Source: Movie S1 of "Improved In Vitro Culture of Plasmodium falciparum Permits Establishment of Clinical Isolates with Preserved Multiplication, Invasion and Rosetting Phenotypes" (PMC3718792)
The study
The authors compare ways of growing the malaria parasite P. falciparum in human red blood cells, using isolates from Ugandan children and laboratory strains. They measure multiplication, invasion and rosetting, which is the binding of two or more uninfected red cells to an infected one.

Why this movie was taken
To follow a rosette live around a red cell carrying a schizont, the late, multinucleate stage of the parasite. The parasite is FCR3S1.2, a laboratory clone selected for high rosetting; the companion still figure describes static growth. No drug or antibody treatment is mentioned. Single panel, greyscale phase contrast, no fluorescent marker, 63x oil objective on a spinning-disc microscope system. At each time-point four images were captured through about 1 µm of depth. Frames are 30 s apart; the clock at bottom right (min:s) runs from 00:00 to 07:30. There is no scale bar, and no arrows or labels mark the cells.

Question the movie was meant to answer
What, if anything, happens to the infected cell and to the red cells bound to it over these minutes, and when?

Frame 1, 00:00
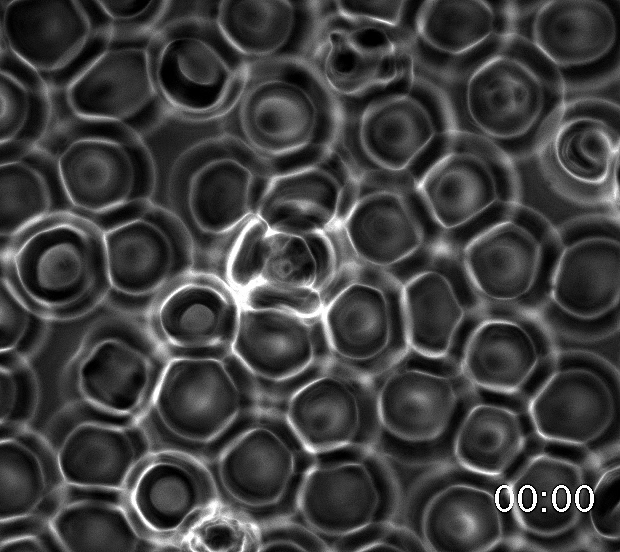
The infected red cell at the centre of this rosette houses a schizont, a parasite that has replicated its nuclei and is packaging them into merozoites, the invasive daughter cells. From other work, such a parasite displays PfEMP1 adhesins on knobs at its host's surface. In FCR3S1.2 these grip uninfected red cells through blood group A sugar and, on group O cells, heparan sulfate [PMC4351205]; complement receptor 1 serves other rosetting lines, and how much each receptor contributes is debated [PMC7050047]. A mature schizont normally ends by egress: the vacuole and host membranes rupture, and freed merozoites must find and enter new red cells within minutes. The movie can test whether this host cell ruptures, and whether its bound neighbours then let go, deform or are invaded.

At 00:00 the host cell is still intact, with a continuous outline around a mottled, compartmented interior. The small ringed body inside is probably the digestive vacuole with its haemozoin, though individual merozoites cannot be counted. At least three red cells, on both flanks and below, are pressed against it and seen partly edge-on, and another abuts it above. Most surrounding cells instead lie flat as discs, so adhesion, more than crowding, probably holds the inner ones upright. No release or invasion is evident yet. Elsewhere one red cell is already crumpled and one disc already carries dark inclusions, so neither feature by itself marks a new invasion.

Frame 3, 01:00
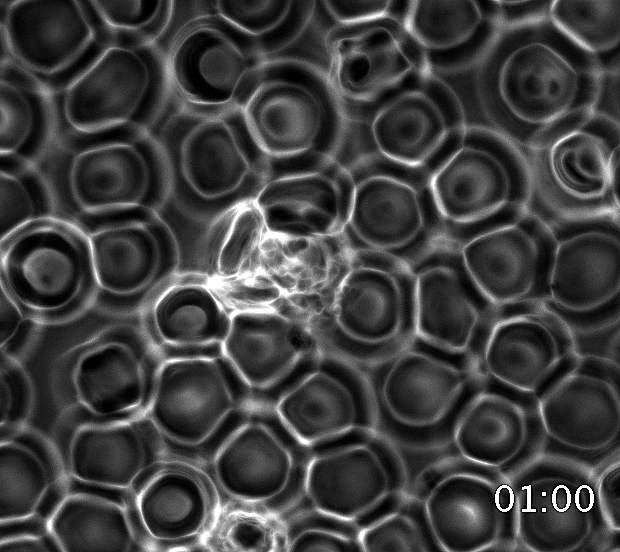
The schizont egresses: between 00:30 and 01:00 the host cell loses its outline, and a cluster of small rounded bodies, very probably mostly merozoites, spills out where it sat. The host was still intact at 00:30, so rupture took under 30 s. In other work, parasite kinase PKG triggers a protease cascade (SUB1, then SERA6) that breaks down the vacuole membrane and red cell cytoskeleton [PMC8167364]. The host membrane then curls back, buckles and everts in about 0.4 s, throwing merozoites outward and leaving a bunch of membrane vesicles [PMC4233320], so some of the rounded bodies could be host membrane. The frames fit such a burst but cannot resolve those steps.

The small bodies spread mainly between the lower bound cell and the flat red cell beside it, whose near edge is now studded with them. That suggests contact, not yet invasion. A compact, darker granular clump at the margin of the disc below could be the haemozoin-bearing residual body, or clumped merozoites. A few specks beside discs away from the rosette were already there at 00:30, so not every small body need come from this schizont. The left, upper and lower rosette cells remain beside the release site, though the left and lower ones have shifted outward; the right-flank cell is no longer distinguishable.

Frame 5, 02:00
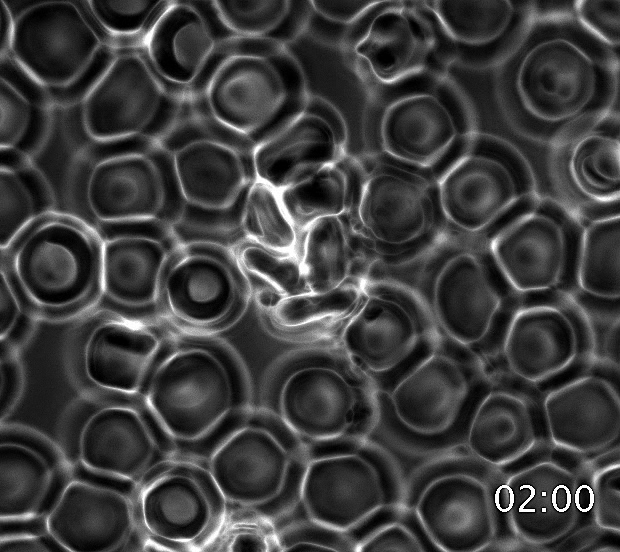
The freed merozoites disperse and the surviving rosette cells close in on the space their host left. The dense cluster is largely gone by 01:30; by 02:00 small bodies remain at red-cell margins, on the clump's right flank and beside neighbouring discs. The others may have drifted out of focus, be hidden between cells or have entered one; 30 s sampling could miss an entry, and no internalised parasite is clear.

The red cells do not let go. About six now pack together, several edge-on, and the formerly flat cell below tips, looking cupped at 01:30 and edge-on by 02:00. Two red cells occupy the vacated centre, an upright one and a dark, compact one above it, just below the original upper cell. One is probably the missing right-flank cell; the other was probably hidden over or under the schizont. Host membrane remnants still carrying PfEMP1, or merozoites bridging cells, could hold the group; flow after rupture may also push them together.

The lower-right neighbour now has a dark body against its face, and the disc above it has irregular, doubled contours, as if it moved between depth images. In other work, merozoites deform red cells before entering, but tilt or defocus could also explain these changes.

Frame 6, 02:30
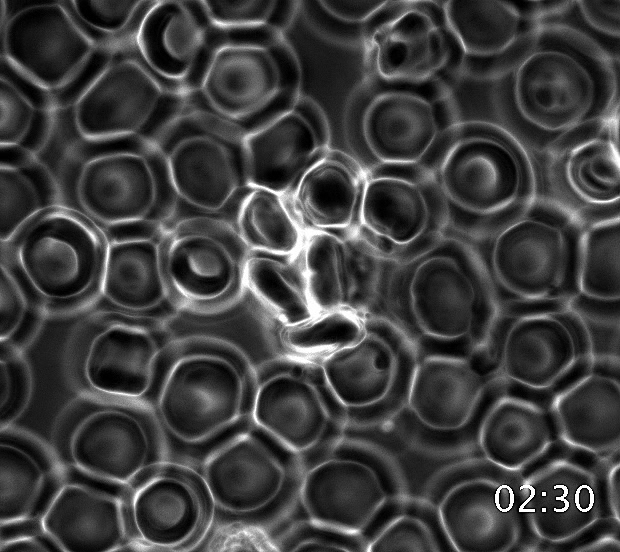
The red cells stay clustered after egress while the merozoites keep moving among them, touching cells but without a clear entry. The upright cells still share tight junctions around the lost host's position, 90 s or more after rupture, so they do not need the intact infected cell to stay packed for this long. Residual PfEMP1-bearing membrane remains a plausible glue, though crowding may help, and the blurred granular material beside the clump's right flank could be such debris.

The lower-right neighbour's dark body has moved from near its upper edge to its right side, more than the cell's own shift explains. It could be a merozoite travelling over the surface, a parasite already inside, or a mark carried round as the cell turned. The disc above it now shows one compact outline and a darker interior, with small bodies at its lower edge. The compact cell that emerged above the centre is now round and dark too, while the rosette's original upper cell tips away from it, with part of its interior still dark. Merozoite contact might cause the rounding, but tilt or focus still could. The granular clump has left the right margin of the disc beneath the cluster, and a few small bodies now sit at its upper edge; detachment, hiding or entry are all possible.

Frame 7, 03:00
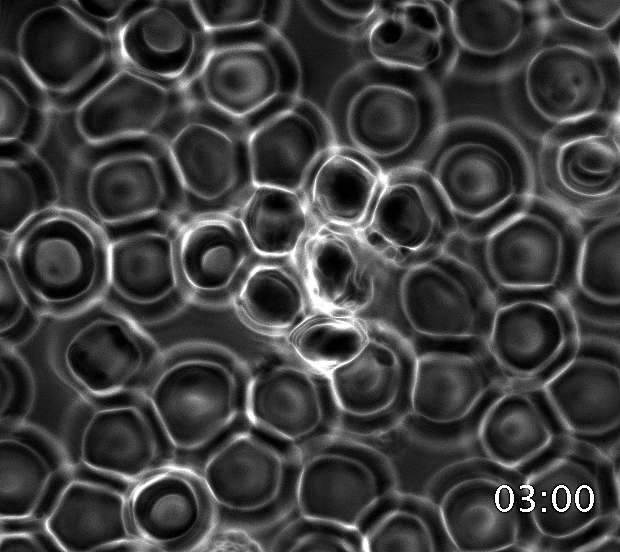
The clump loosens as its red cells turn and relax, without dispersing. The rosette's original upper cell, tilted against the host at the start, now lies flat as an ordinary disc beside the clump. The left cell, a narrow rod at 02:30, now shows a nearly round outline; the upper-left cell broadens to a polygon, and the lower cell swings from edge-on toward oblique. Several junctions have become corners or short contacts. The force holding these cells upright is therefore probably weakening or redistributing, perhaps as residual adhesive membrane is shed or merozoites move; flow could also turn them.

The central cell does the opposite: its smooth upright profile becomes crumpled, with folds and a curled, membrane-like loop on its right flank, where the granular material lay. Merozoites may be deforming it, before or after an entry, or host-membrane debris may overlie it. Repeated outlines probably reflect motion between depth images.

Small dark bodies now sit distinctly at the lower edge of the disc to the right, consistent with merozoite attachment. The lower-right neighbour keeps its dark body, now more oval and near the upper edge; entry remains unproven.

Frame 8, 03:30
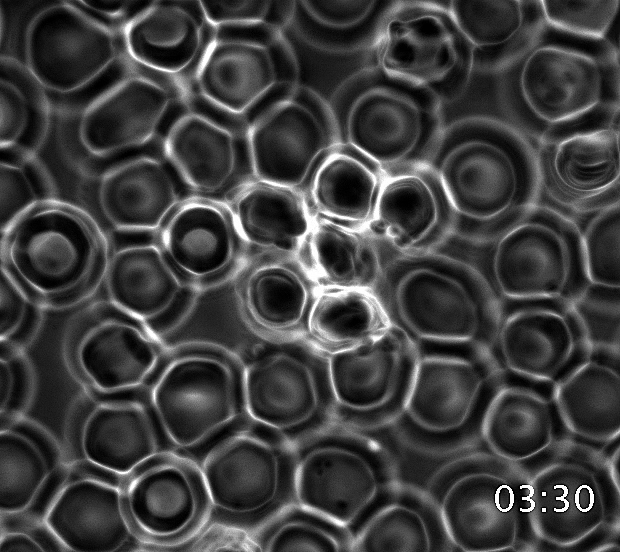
The red cells remain clustered but rearrange, and merozoites still appear to be at their surfaces rather than clearly inside. The lower cell swings further from edge-on and moves up against the central cell, while the upper-left and left cells part, leaving a gap where they met. Contacts are thus breaking and re-forming unevenly, which fits residual adhesive membrane or merozoites holding some faces better than uniform release; flow could still contribute.

The central cell stays crumpled and looks shorter, with folds and a looped structure on its right flank, so its distortion has now lasted at least 30 s. Merozoite indentation or overlying host membrane could cause this.

The lower-right neighbour no longer shows the oval dark body over its face; small dark bodies instead sit along its upper margin. This weakens the case for a parasite inside it. A small body now projects from the upper-left cell's lower edge, and those on the right-hand disc persist, consistent with continued attachment. New specks over a disc farther below could be dispersed merozoites or debris.

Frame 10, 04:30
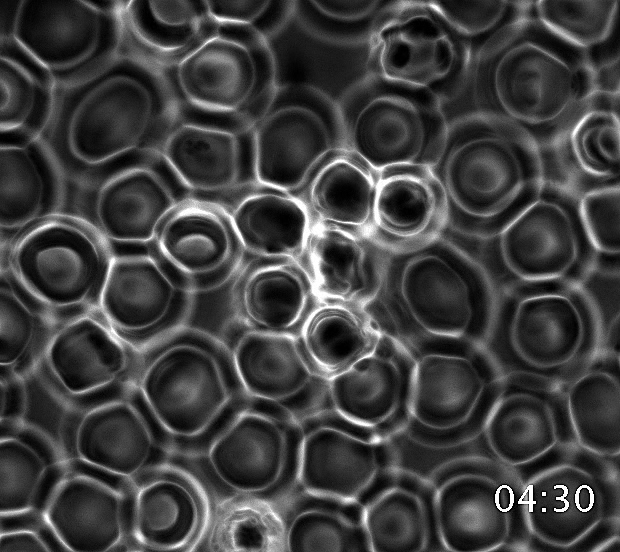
The rosette's remnant keeps loosening, while one red cell that carried probable merozoites becomes a better candidate for invasion. The lower cell turns nearly face-on by 04:00 and then moves away from the central cell, leaving only a narrow link by 04:30. Residual PfEMP1-bearing membrane may be losing its hold there, but discs outside the rosette also tilt and drift, so flow probably contributes.

The right-hand disc still has small bodies along an irregular lower edge at 04:00. By 04:30 its outline is smooth and round, those bodies are no longer distinct, and its interior is mottled; it is also about a sixth narrower than at 02:30. Merozoites may have entered, moved across its face or detached; tilt or rounding up could also explain the change, and no ring-stage parasite is recognisable.

The central cell stays crumpled for at least 90 s. That is too long for pre-invasion deformation, which lasts about 10 s in other work, but the crenation that follows invasion lasts minutes [PMC4344246], so echinocytosis, adherent host membrane or a folded, tilted cell all remain possible. Small bodies persist at the lower-right neighbour's upper margin, whereas the specks on the more distant disc vanish by 04:00 and similar ones appear over another disc by 04:30, so they were probably drifting, not settled parasites.

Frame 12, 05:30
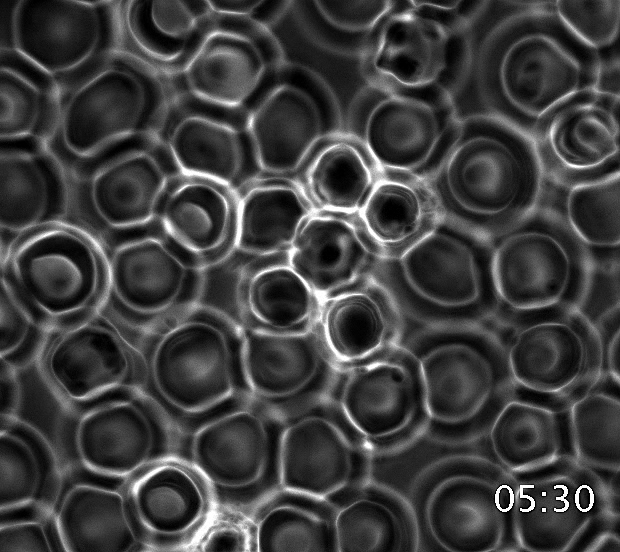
The crumpled central cell re-expands, so it was at least partly folded or seen on its side. It broadens by 05:00 while still creased inside, then by 05:30 has a rounded, shallowly scalloped outline with a dark centre. In other work, red cells crenate (echinocytosis) 20-60 s after a merozoite enters and stay so for 5-10 minutes [PMC4344246]; this could be part of such an episode, already under way or easing. Residual deformation or turning could also explain it, and no parasite is recognisable inside.

The right-hand disc becomes a weaker invasion candidate: small dark bodies reappear at its lower margin, so some may have been hidden rather than internalised, and by 05:30 granular material also lies along its right flank. The lower-right neighbour now has one distinct dark body just within its rim, attached or newly entered.

The cluster still holds over four minutes after rupture, and the broadened central cell now fills much of the space between its neighbours. The lower cell's right flank clears of small bodies by 05:30, suggesting that merozoites or debris detach without that cell leaving the group.

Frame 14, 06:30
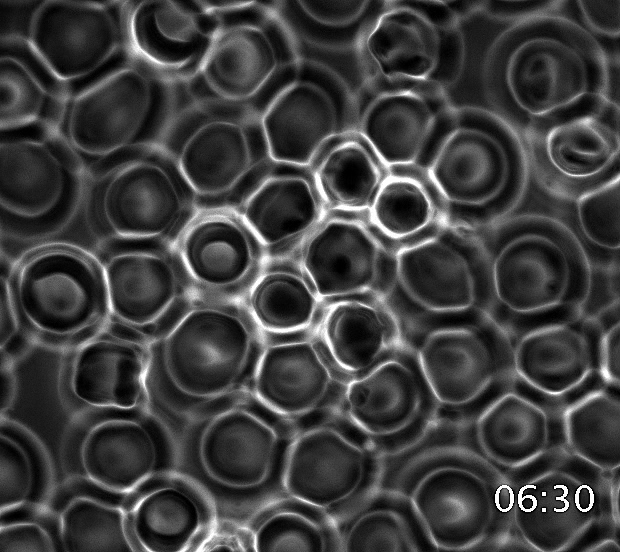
The red cells recover smoother shapes and their contacts loosen, while probable merozoites still move at their surfaces. The central cell loses its scallops by 06:00 and has a smooth polygonal outline by 06:30, so its distortion was reversible. That does not exclude echinocytosis, which also resolves; in other work on P. falciparum, however, it lasted about 5-10 minutes (median 426 s) [PMC3515438], whereas the distortion seen here, from 03:00, lasted some three minutes. Unfolding or turning is therefore at least as likely. Its persistent dark spot could be the cell's dimple or a parasite. Gaps open between it and the upper-left and left cells, though the group does not scatter, consistent with weakening residual adhesion or flow.

The right-hand disc sheds granular material: by 06:00 a clump lies clear of its flank, and by 06:30 the disc has a smooth rim without distinct bodies. Detached merozoites or host-membrane debris would fit, so its clean surface is not evidence of invasion.

The lower-right neighbour has small bodies at its upper-left margin by 06:00 and a dark body at its left margin by 06:30, where the outline is indented. A merozoite may be deforming it, but cell rotation or a different merozoite is possible, and entry remains unproven. The upper-left cell also acquires a dark patch near its lower edge, where a small body had sat earlier.

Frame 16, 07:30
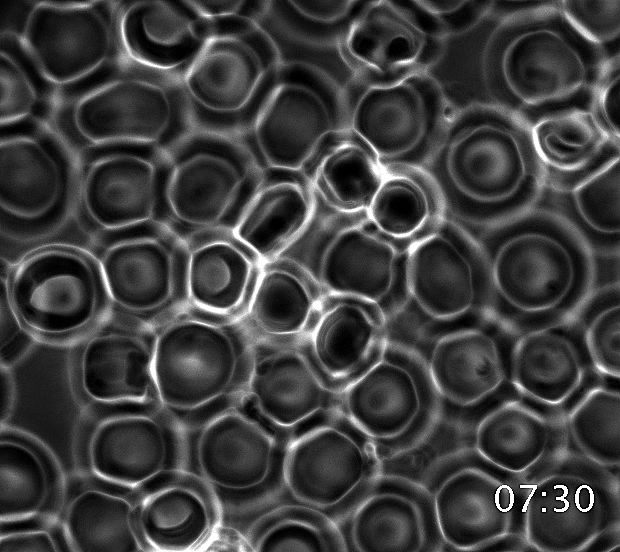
The red cells still cluster at least six and a half minutes after egress, but they keep turning and re-pairing, and no invasion is proven. The upper-left cell swings from broad to edge-on by 07:30, its tip meeting the left cell and a bright-centred cell just outside the group, while a wide gap separates it from the central cell. The group is spread only about a tenth wider than at 02:30, but patches of ordinary discs nearby keep together about as well. Residual PfEMP1-bearing membrane could hold such small contacts; crowding in the settled layer could too.

The central cell becomes smooth and loses its dark spot by 07:00, which favours a dimple or fold over a parasite. The lower-right neighbour likewise recovers a smooth rim and a clean face, so its body was probably attached or overlying and then moved off. The upper-left cell keeps a compact dark patch at 07:00, but seen edge-on its interior shows two dark areas, as tilt or a dimple might produce.

Small bodies instead gather at the left margin of the disc beneath the cluster, and a granular mark appears on a disc farther right, consistent with drifting merozoites or debris. One dark body near another disc's rim holds its place over this minute, at 07:00 interrupting the rim itself, so it could be firmly attached or internal.

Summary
A schizont-infected red cell ends its cycle by egress, releasing merozoites that must quickly enter new red cells. In other work, PfEMP1 adhesins on the infected cell hold its rosette, while a PKG-SUB1-SERA6 cascade opens the vacuole and host membranes [PMC8167364] and the host membrane ends as a bunch of vesicles [PMC4233320].

Here the host cell is intact through 00:30 and ruptured by 01:00, leaving small bodies, very probably mostly merozoites, among the bound cells. Most disperse from the release site by 01:30-02:00, but some small bodies stay at red-cell margins and change place between frames.

About six red cells close in on the vacated position by 02:00, several edge-on, including two that emerge in the vacated centre. The original upper cell flattens into an ordinary disc by 03:00. The others turn, loosen and re-pair, yet remain grouped at 07:30. Residual PfEMP1-bearing membrane or merozoites may hold them; flow and crowding could contribute. The central cell crumples from 03:00, re-expands by 05:30 and is smooth by 06:30, so its distortion was reversible, as unfolding or a short echinocytosis would be. No entry of a merozoite is seen.

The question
The movie answers partly. It clearly shows that the infected cell ruptures between 00:30 and 01:00, scattering small bodies among its neighbours. The bound cells do not scatter: they pack together by 02:00, loosen gradually from 03:00, and are still loosely grouped at 07:30, although individual contacts break and re-form.

It does not establish invasion. Probable merozoites lie against red cells, such as the right-hand cell at 03:30, but most candidates later lost their bodies or regained smooth outlines. Dark inclusions, a crumpled cell and a few loose specks were present before rupture, so none of these is diagnostic. With 30 s sampling, overlap and depth-image motion, a quick entry could be missed, and the movie ends too early for clearly recognisable rings to be expected.

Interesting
1. The cluster outlasts its infected cell by at least six and a half minutes. Shed host membrane may still bridge red cells. But from 02:30 to 07:30 the group spreads by about a tenth, while two patches of ordinary discs change by less than a tenth, so staying together is weak evidence of adhesion; the early edge-on packing is stronger. I am confident of the persistence, but not its cause. Labelling PfEMP1 and host membrane, or adding heparin or gentle flow after egress, would test this.

2. Several clustered cells look smaller and darker than surrounding discs from 02:30-03:00 to 07:30. The right-hand one narrows from near disc width to about three-quarters of it, after small bodies gathered at its edge. They might have rounded up after merozoite contact, or be tilted or at another focal height, since phase contrast is sensitive to thickness. Confidence in the change is moderate, in its cause low. Fast volumetric imaging with membrane and calcium dyes, compared with a rosette without egress, would separate these.

3. A disc right of the cluster carries one dark body near its lower-right rim from 05:30 to 07:30. A similar body lies at or just inside that corner from 01:30 to 03:30 but not at 04:00-04:30, and a speck lay beside the same disc at 00:30, before rupture. It could be a firmly attached merozoite, a newly entered parasite, or unrelated debris. Confidence in its late persistence is moderate, in its identity low. A DNA dye with a red-cell surface stain, followed for several hours, would show whether it is internal and develops into a ring.

